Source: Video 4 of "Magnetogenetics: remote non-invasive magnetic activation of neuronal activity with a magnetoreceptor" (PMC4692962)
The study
The authors express MAR, a pigeon homologue of the iron-sulfur cluster assembly protein Isca1, in HEK-293 cells, cultured neurons and C. elegans, apply external magnetic fields, and test for cellular or behavioural responses.

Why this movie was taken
It belongs to the tests of field direction. Primary cultured rat hippocampal neurons (from embryonic day 18) carry MAR and the calcium sensor GCaMP6s (brighter when calcium rises). Two orthogonal pairs of coils around the dish, used one at a time, give a field along X or Y, at most about 1 mT at the dish centre. Single panel: a heat map of relative fluorescence change, ΔF/F0, from 0 (dark blue) to 1 (dark red). Calcium imaging used an upright microscope with a 40x water-immersion objective. Scale bar length, frame interval and field on/off times are not stated for this movie.

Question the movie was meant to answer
Does GCaMP6s fluorescence in these neurons change when a magnetic field is applied along X or Y, and does field direction make a difference?

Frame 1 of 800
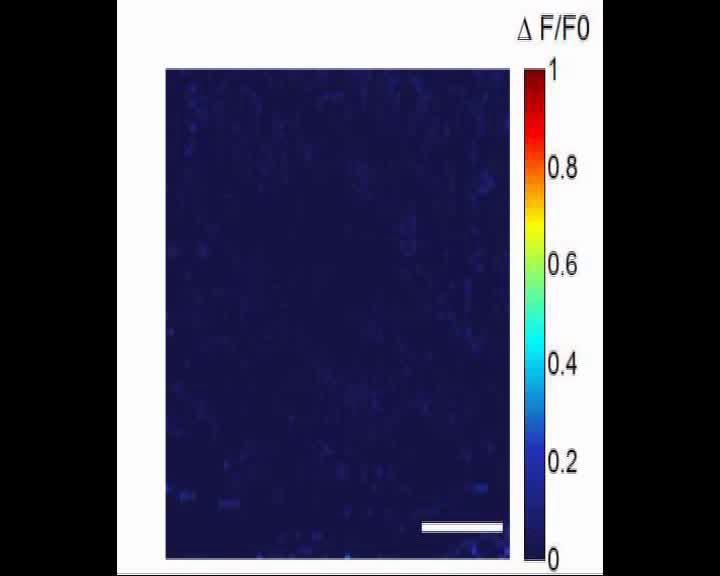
These cultured hippocampal neurons are at rest: GCaMP6s fluorescence sits at or near its reference level across the field, with only scattered flecks of about 0.1 to 0.2 ΔF/F0 that look more like noise than cells. A resting neuron holds cytosolic calcium near 100 nM by pumping it out of the cell and into the ER. When it fires, voltage-gated channels and synaptic NMDA receptors admit calcium, which binds the calmodulin part of GCaMP6s and brightens it. The sensor rises over a few hundred milliseconds and decays more slowly, so it blurs spike bursts together. Because the map shows only change from baseline, quiet somata and neurites are invisible here, and their absence does not mean the field lacks cells.

The neurons also carry MAR, an Isca1 homologue whose family normally helps build iron-sulfur clusters. The experiment asks whether a field of about 1 mT along X or Y makes calcium rise through MAR. How it could open a channel is unclear. Physical estimates for a related protein complex argue against such sensitivity (PMC5016093), and a replication attempt with X and Y fields found no response (PMC5352684), although the authors dispute that test (PMC6240619). Connected hippocampal cultures also burst spontaneously, so a rise alone would not prove a magnetic response; its timing against the field would matter.

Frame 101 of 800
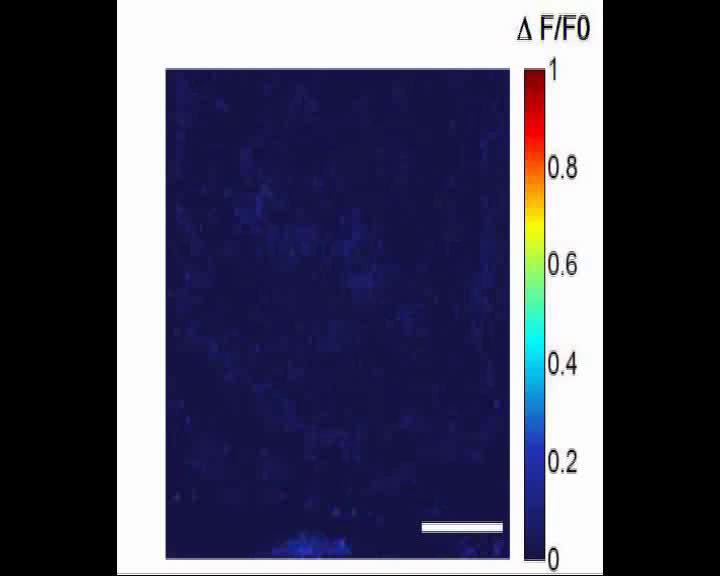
Most of these neurons stay at resting calcium, but by frame 101 one compact region at the lower edge of the field has risen to roughly 0.2 ΔF/F0. It holds together as a single patch, unlike the scattered flecks around it, so it is probably part of a soma or thick dendrite cut off by the field edge. A few spikes, or a modest synaptic input opening NMDA receptors and voltage-gated calcium channels, could produce a rise this small. Slight movement or focus drift of a bright cell could too, and a lasting or growing signal would favour calcium.

Elsewhere, a faint curved band and diffuse patches stay near 0.1 or below. They may trace cell borders or neurites. A broad flicker filled one half of the field around frame 61 and was gone a few frames later, which no group of cells would produce by firing, so it was probably a brief change in brightness or position. A local rise while the rest stays quiet argues against a network-wide burst so far. No field label is showing yet, so neither coil axis can account for it.

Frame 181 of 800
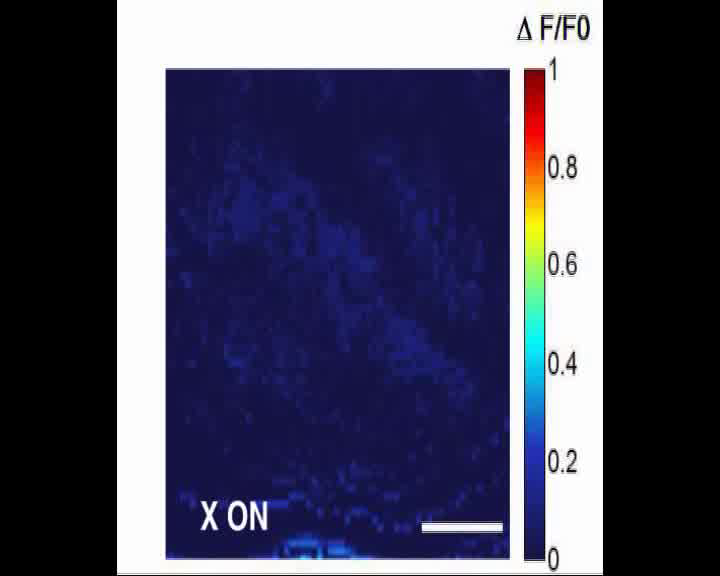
The neurons show no clear calcium transient in the first 30 or so movie frames of the X-axis field, whose label appears between frames 151 and 153. By frame 181 a diffuse oblique band across the middle of the field reads only about 0.1 ΔF/F0. It is slightly more coherent than before the field, but a trace was already present. A burst of spikes would normally drive GCaMP6s well above this, so any calcium entry here is small; slow focus drift could look the same.

Before the label, thin curved contours appeared, vanished and returned, probably tracing the edges of a large soma and nearby processes. Signal confined to edges suggests the cells shifted slightly against their baseline image. The patch at the lower edge strengthened with those contours and is now split into stripes, so my earlier calcium reading of it weakens: movement is likelier. MAR has not yet produced a convincing response to X.

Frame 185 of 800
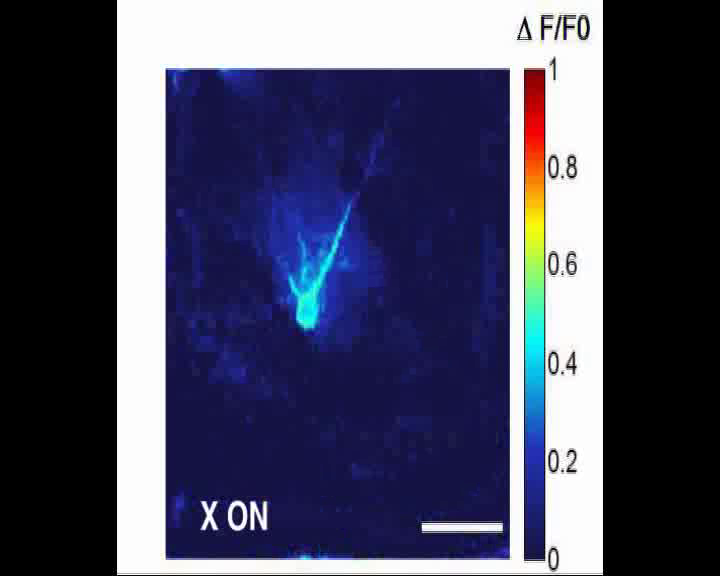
One neuron has now had a clear calcium rise during the X-axis field. Its soma and main dendrite reach about 0.4 to 0.5 ΔF/F0, with shorter processes also lit and the signal fading along the distal dendrite. GCaMP6s fills a whole, branching cell instead of tracing its edges, so calcium entry is much likelier than movement. Probably the neuron fired several spikes, which spread back into the dendrites and opened voltage-gated calcium channels there; synaptic input could have started this. The surrounding haze may be out-of-focus light or weakly active neurites.

The cell appears in a single step and the background pattern changes with it, including loss of the oblique band, so a sampling gap or cut could hide the rise and its true speed cannot be read. The event follows the X label by at least 30 movie frames, and no other soma responds comparably. That timing is compatible with a MAR effect, but equally with spontaneous firing.

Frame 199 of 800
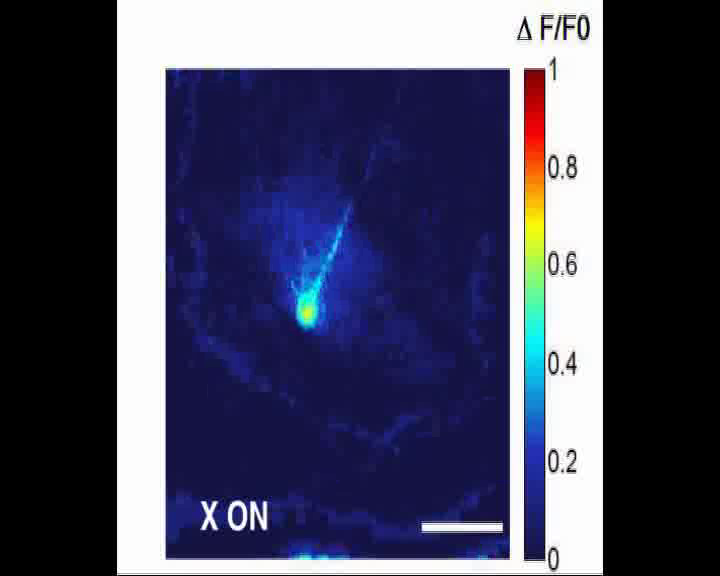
The active neuron is clearing calcium from its dendrites sooner than from its soma, then probably receives a small second calcium input. The soma's centre climbs from about 0.45 to 0.6 ΔF/F0 by frame 190, while the main dendrite and short processes dim through frame 197. Thin dendrites have much membrane for their volume, so pumps and exchangers empty them quickly; the thicker soma fills and clears more slowly, as in other neurons. By frame 199 soma, proximal dendrite and surrounding haze have all brightened again, as a few more spikes would do, although one such step could still be fluctuation.

This sequence within one cell strengthens the case for real calcium entry. Thin contours around the field return by frame 192 together with the lower-edge patch, which still fits slight movement. No other soma joins in, so X has not driven a general response in the MAR-expressing neurons, and spontaneous firing remains possible.

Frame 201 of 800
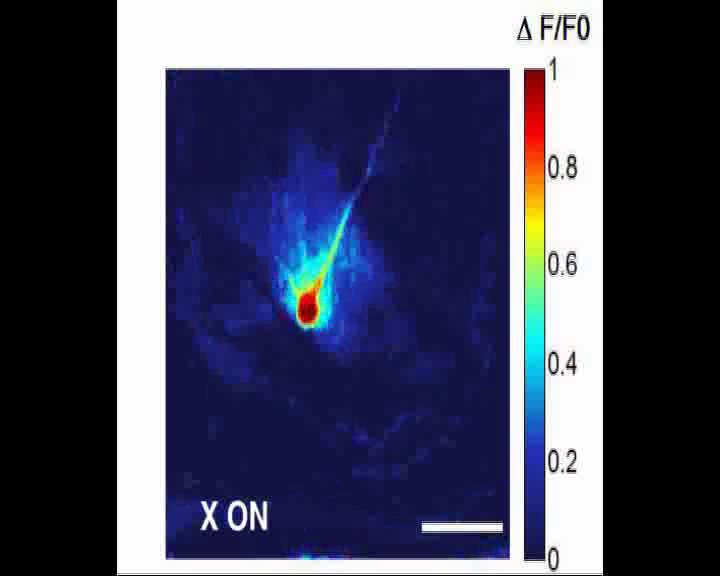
The active neuron has taken in a second, much larger pulse of calcium: by frame 200 its soma jumps from about 0.6 to near 1 ΔF/F0 and stays there at frame 201. The brightening at frame 199 now looks like the start of this event rather than fluctuation. The scale ends at 1, so the true peak may be higher. A dense burst of spikes is the likeliest cause. It would add calcium faster than pumps remove it, and GCaMP6s binds calcium cooperatively, so its signal climbs steeply.

The main dendrite reaches about 0.8 near the soma and fades outward, but its distal part now lights too, as spikes spreading back and weakening would produce. Short processes and streaks beside the soma brighten, probably finer dendrites plus out-of-focus light. The surrounding contours and lower-edge patch dim meanwhile, arguing against movement. No other soma joins, and the rise comes well after X onset, so spontaneous or synaptic bursting remains as plausible as MAR.

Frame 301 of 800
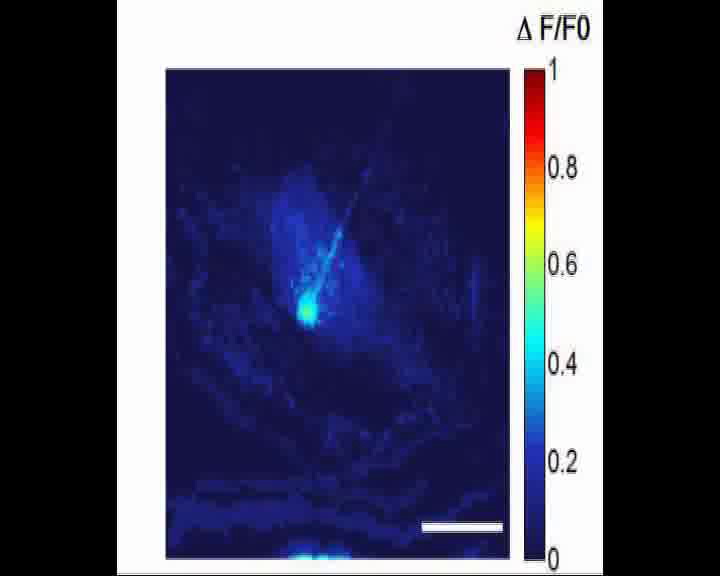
The active neuron is clearing its large calcium load, apparently without another burst. Its soma stays near the top of the scale through about frame 220, which may hide an earlier decline, then falls to about 0.75 ΔF/F0 by frame 251 and about 0.5 by frame 301. Plasma-membrane pumps, sodium-calcium exchange and uptake into the ER probably remove the calcium, while slow release from GCaMP6s stretches the decay. Between frames 225 and 301 the soma and the dendrite's base each lose nearly half their signal above the local haze, whereas the thinner middle and distal dendrite lose about two-thirds, again fitting faster clearance from thin processes.

The fall starts while X is still on; the label disappears between frames 275 and 277, with no break in the decay. Continued field therefore did not sustain calcium entry, though a transient MAR effect remains possible.

The broad haze persists near 0.2 as the soma dims, so it cannot all be light from this soma, as I suggested; neighbouring neurites or drift may contribute. Contours and the lower-edge patch strengthen again, favouring slight movement.

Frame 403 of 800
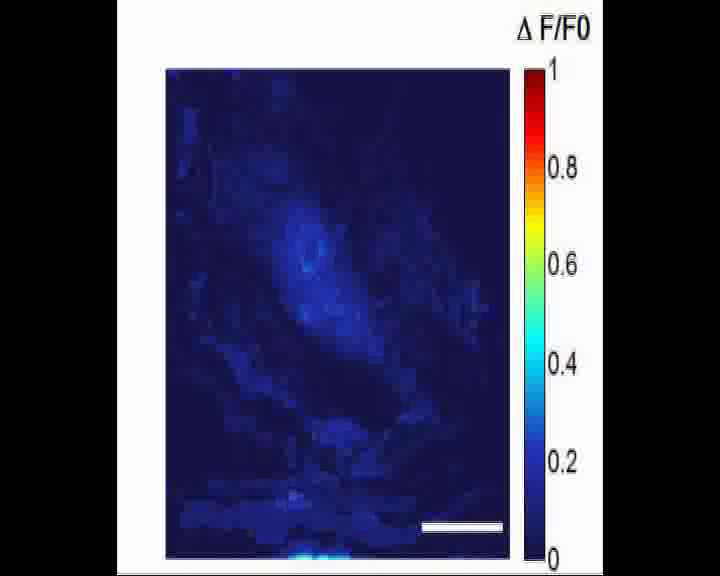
The active neuron has now cleared most of the calcium from its burst and is nearly back to rest. Its soma slides from just under 0.5 ΔF/F0 to about 0.3 by frame 352 and about 0.2 by frame 403, barely above its surroundings, while the main dendrite fades earlier. The soma loses roughly a third of its signal every 50 frames, much as it did from frame 251, before the X label went off. That steady decline fits extrusion and ER uptake with no new burst, and suggests field removal did not alter clearance.

The oblique haze stays near 0.15 to 0.2 after the neuron has faded, so most of it is not this cell's light. It resembles the pre-burst band, so slow focus drift or an out-of-focus cell is likelier. A small ring within it, about 0.25 at frame 403, could be a soma with a sensor-poor nucleus, or an edge exposed by movement; it is too weak to call a response.

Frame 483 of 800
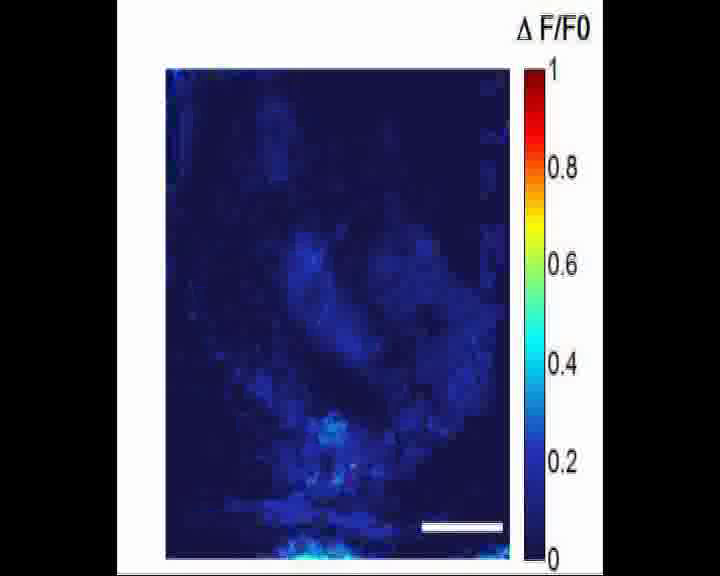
The neurons produce no new burst with no field label showing, and most of the weak changes now look more like movement than calcium entry. The small ring within the oblique band fills in and reaches about 0.3 ΔF/F0 around frame 456, then fades to about 0.2 by frame 483 as the band itself narrows and dims. A compact patch just below the band climbs to about 0.3 at frame 470 and holds there. That could be a few spikes in a soma or thick process, but no dendrite lights with it, unlike in the earlier burst.

The lower-edge patch broadens over the same frames, and by frame 483 the field's side borders and corners also light up while a new haze spreads to one side of the band. Cells do not follow the borders of an image, so a small shift of the sample or its alignment is likelier. Such field-free changes show that isolated signals of 0.2 to 0.3 cannot count as a MAR response.

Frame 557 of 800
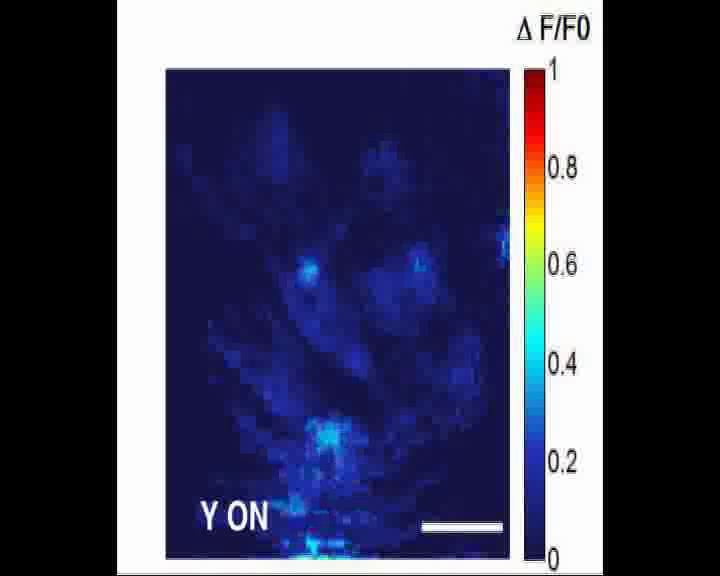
A structure cut off by one side edge has probably taken in a large calcium pulse during the Y-axis field, whose label appears between frames 501 and 503. It jumps from baseline to nearly 1 ΔF/F0 in one step by frame 537, about 35 frames after the label and much like the delay to the first rise during X. It then falls to about 0.85 by frame 541, below 0.6 by frame 545 and about 0.3 by frame 557. The rest of the field barely changes when it appears, which argues against movement, so part of a spiking soma or thick process is likelier. It empties much faster than the X-phase soma did. Because most of the cell lies outside the field, a drifting bright object cannot be excluded.

The other changes are weaker. A compact spot at the upper end of the oblique band reaches about 0.3 by frame 495 and then holds near 0.35, so it rose before the label and Y cannot have started it. The patch below the band climbs only slightly, to about 0.4. A plateau without decay or lit dendrites fits either mildly raised calcium or a bright structure shifted in position or focus. In the neighbouring haze a new spot appears by frame 553 at about 0.3 and must grow or persist to count.

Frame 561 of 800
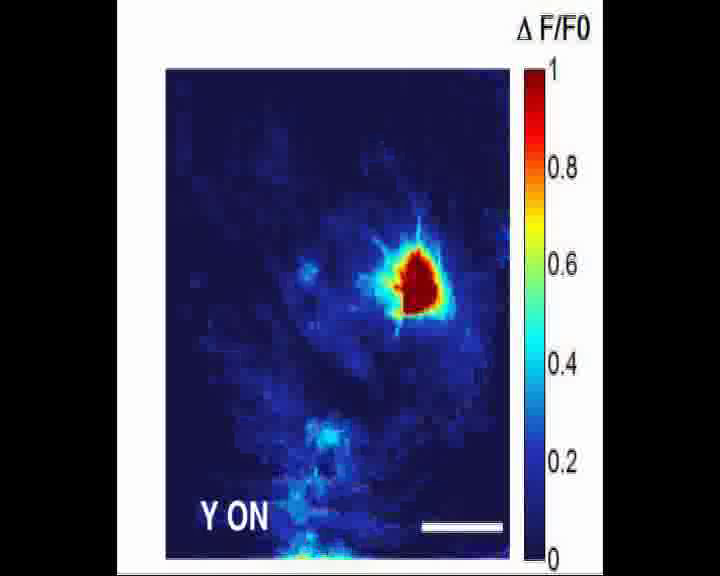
A neuron in the haze beside the oblique band has taken in a large pulse of calcium during the Y-axis field. Between frames 559 and 561 its soma goes from about 0.15, with one spot near 0.3, to the top of the scale, so its true peak may exceed 1 ΔF/F0. Several short processes light to about 0.4 near the soma and fade outward, as spikes spreading into dendrites would produce. A dense spike burst opening voltage-gated channels is likeliest; movement could not easily fill a whole branching cell. The abrupt onset could hide a sampling gap.

The spot present since frame 553 now looks like the event's start, and the haze I put down to shift was probably partly this cell. Meanwhile the upper-band spot dims slightly, the lower patch holds near 0.4 and no other soma within the field joins. The burst follows the Y label by nearly 60 frames and the border structure's flash by more than 20, so the two were not synchronised. The large pulse after X came about 48 frames after its label. Similar delays fit a slow effect of the field, but with a single application of each axis they cannot separate MAR from spontaneous or synaptic bursting.

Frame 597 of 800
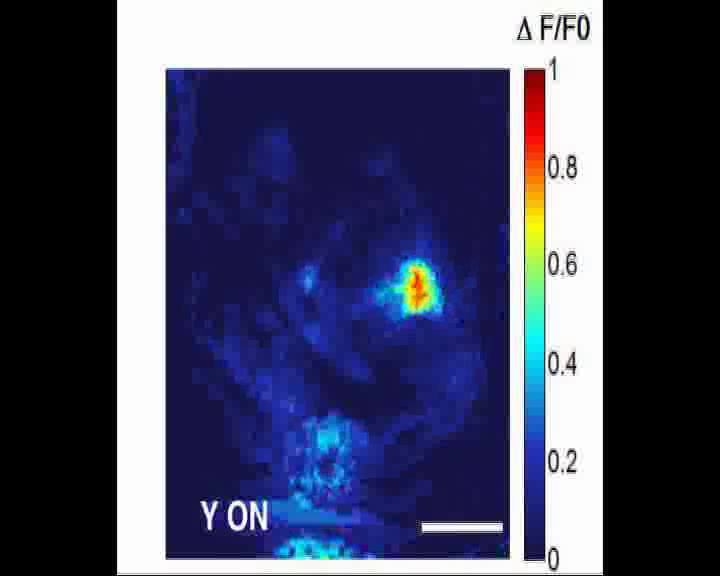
The Y-phase neuron begins clearing its calcium with the field still on, after an uneven plateau. Its soma stays clipped at the top of the scale through about frame 591, which hides the early decline, but its clipped core and the process beside it had already shrunk by frame 577. Both dip sharply at frame 581 and partly recover by frame 585, with that process going from about 0.5 to below 0.4 and back. A brief extra run of spikes could refill the cell like this, and a momentary focus change could mimic it. From frame 591 the fall is clear: the soma reads about 0.95 at frame 593 and 0.8 by frame 597. The thin upper processes have almost vanished, while the thicker stump beside the soma stays lit, consistent with faster emptying of thin dendrites.

This fall takes fewer movie frames than the X-phase neuron's, though uneven sampling could exaggerate it. As with X, continued field did not hold calcium up. No other soma joins; the lower patch spreads into a speckled ring as contours return, which favours movement over firing.

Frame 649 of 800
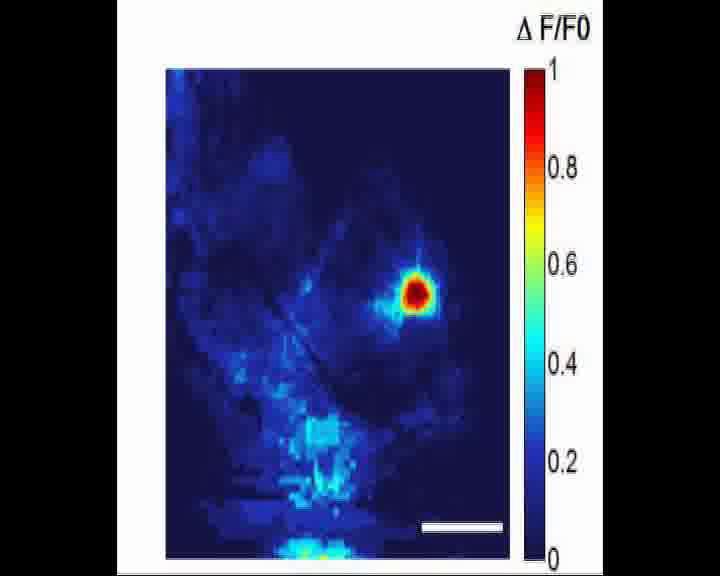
The Y-phase neuron takes in a second large pulse of calcium while the field is still on. Its soma falls on to about 0.75 ΔF/F0 by frame 601, then returns to the top of the scale in one step by frame 603. The clipped core widens until about frame 615, a thin upper process lights again, and the process beside the soma returns to about 0.5. Renewed spiking, with calcium entering before the first load was cleared, explains this best, because soma and processes rise together while the rest of the field changes little.

The Y label disappears between frames 625 and 627 with no new rise. The core then shrinks gradually to frame 645 and more sharply at frame 647. Pumps and ER uptake are probably overtaking entry, but clipping hides when clearance began, so field removal need not have triggered it. Repeated pulses under one continuous field also fit intrinsic or synaptic bursting.

The sharper step at frame 647 coincides with a change across the field: speckles and contours strengthen on one side while the other, where this neuron lies, darkens. Movement or a change in focus or illumination therefore exaggerates the fall there.

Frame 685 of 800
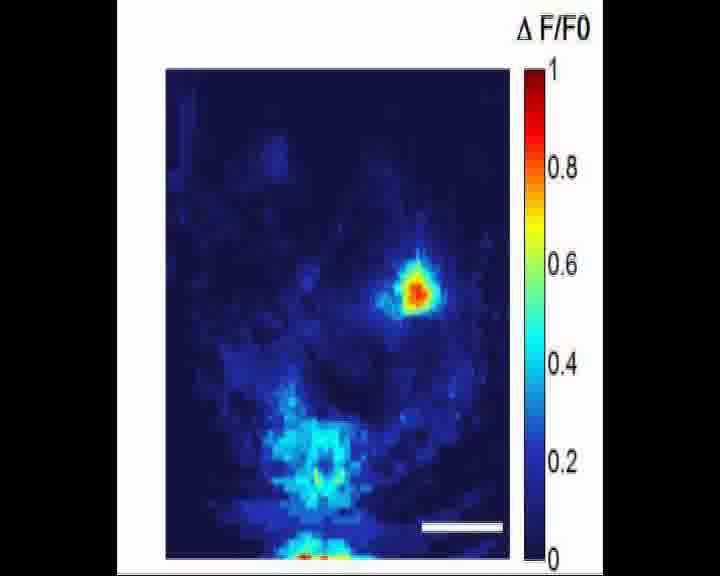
The Y-phase neuron is now clearing its second calcium load without another burst. Its soma's clipped core shrinks through frame 661, leaves the top of the scale between frames 671 and 673, and the soma reaches about 0.8 ΔF/F0 by frame 685, while the process beside it dims slightly. Once off the clipped range it loses a little under 1% per frame, close to the X-phase neuron's rate, so similar pumping and ER uptake, stretched by slow GCaMP6s unbinding, could explain both. The base of the upper process stays lit, perhaps because this thicker segment empties slowly or because focus shifted.

With no field label showing, the lower patch spreads sideways from frame 667 and strengthens to about 0.4 to 0.5, while the edge patch fluctuates upward to about 0.75. Such lasting growth revives the possibility of calcium build-up in a cell there, but ragged, shifting outlines and no branching dendrite still allow movement or focus drift. Either way, large signals arise here without a field.

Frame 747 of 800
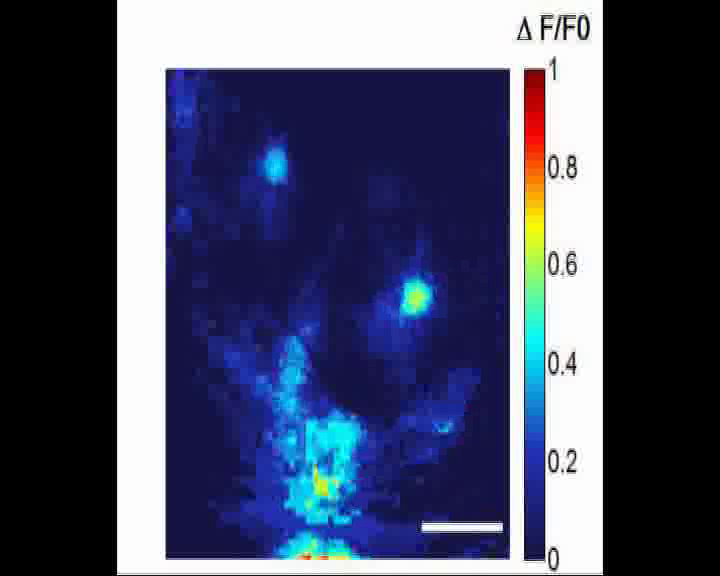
The Y-phase neuron's signal stops falling partway, with no field label showing. Its soma drops from about 0.8 to 0.6 ΔF/F0 by frame 706, then stays near 0.6 to 0.65 through frame 747. Its side process and the base of the upper one fade, so the lit area contracts toward the soma. Occasional spikes, or slow calcium release from the ER, could be balancing removal in the soma. However, the lit centre also moves by about a sixth of the lit soma's diameter during the plateau, so movement or focus drift could be propping up the signal. Unlike the X-phase neuron, this cell does not follow one steady decline.

A compact body across the field from it rises in fits from about 0.15 to 0.4 by frame 706 and then holds, with a faint streak below that may be a process. Modest firing in a small soma is plausible, but the lack of decay also suits a shift in focus. The lower patch meanwhile extends upward as a ragged column and gains a brighter core, still ambiguous between calcium build-up and movement. Neither change depends on an applied field, which weakens any claim that field onset is needed for such signals.

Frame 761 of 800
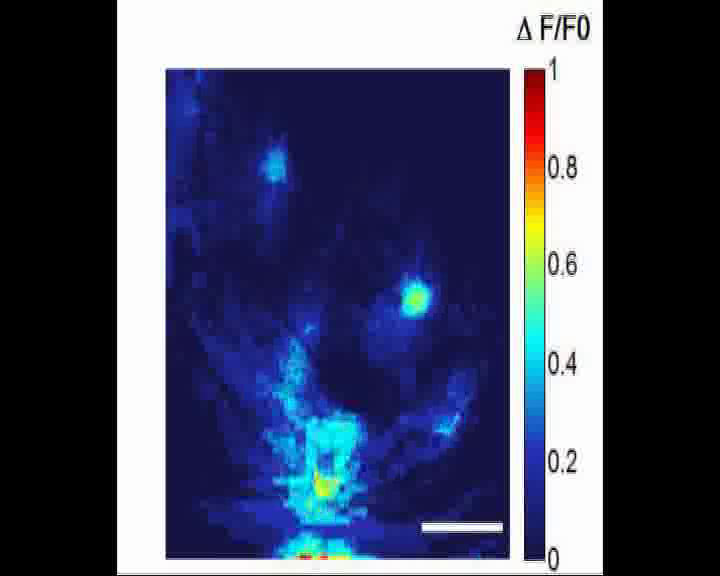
The Y-phase neuron stays in its partly loaded state, with no new burst and little net clearance. Its soma holds near 0.6 ΔF/F0 and its processes remain faint, so calcium entry or release still seems roughly to match removal, unless focus drift is holding the signal up. No field label is showing, so this plateau does not depend on an applied field.

The compact body across the field dims slightly, from about 0.35 to 0.3, around frame 756. That could be the start of calcium clearance after modest firing. However, thin curved contours sharpen on both sides of the field at the same time, so a small shift of the sample explains it equally well.

The lower patch keeps its core near 0.6 to 0.65 while its fringes and the column above it rearrange without spreading as a wave or lighting a dendrite. This tilts the reading toward movement over continuing calcium build-up, without excluding a loaded cell beneath.

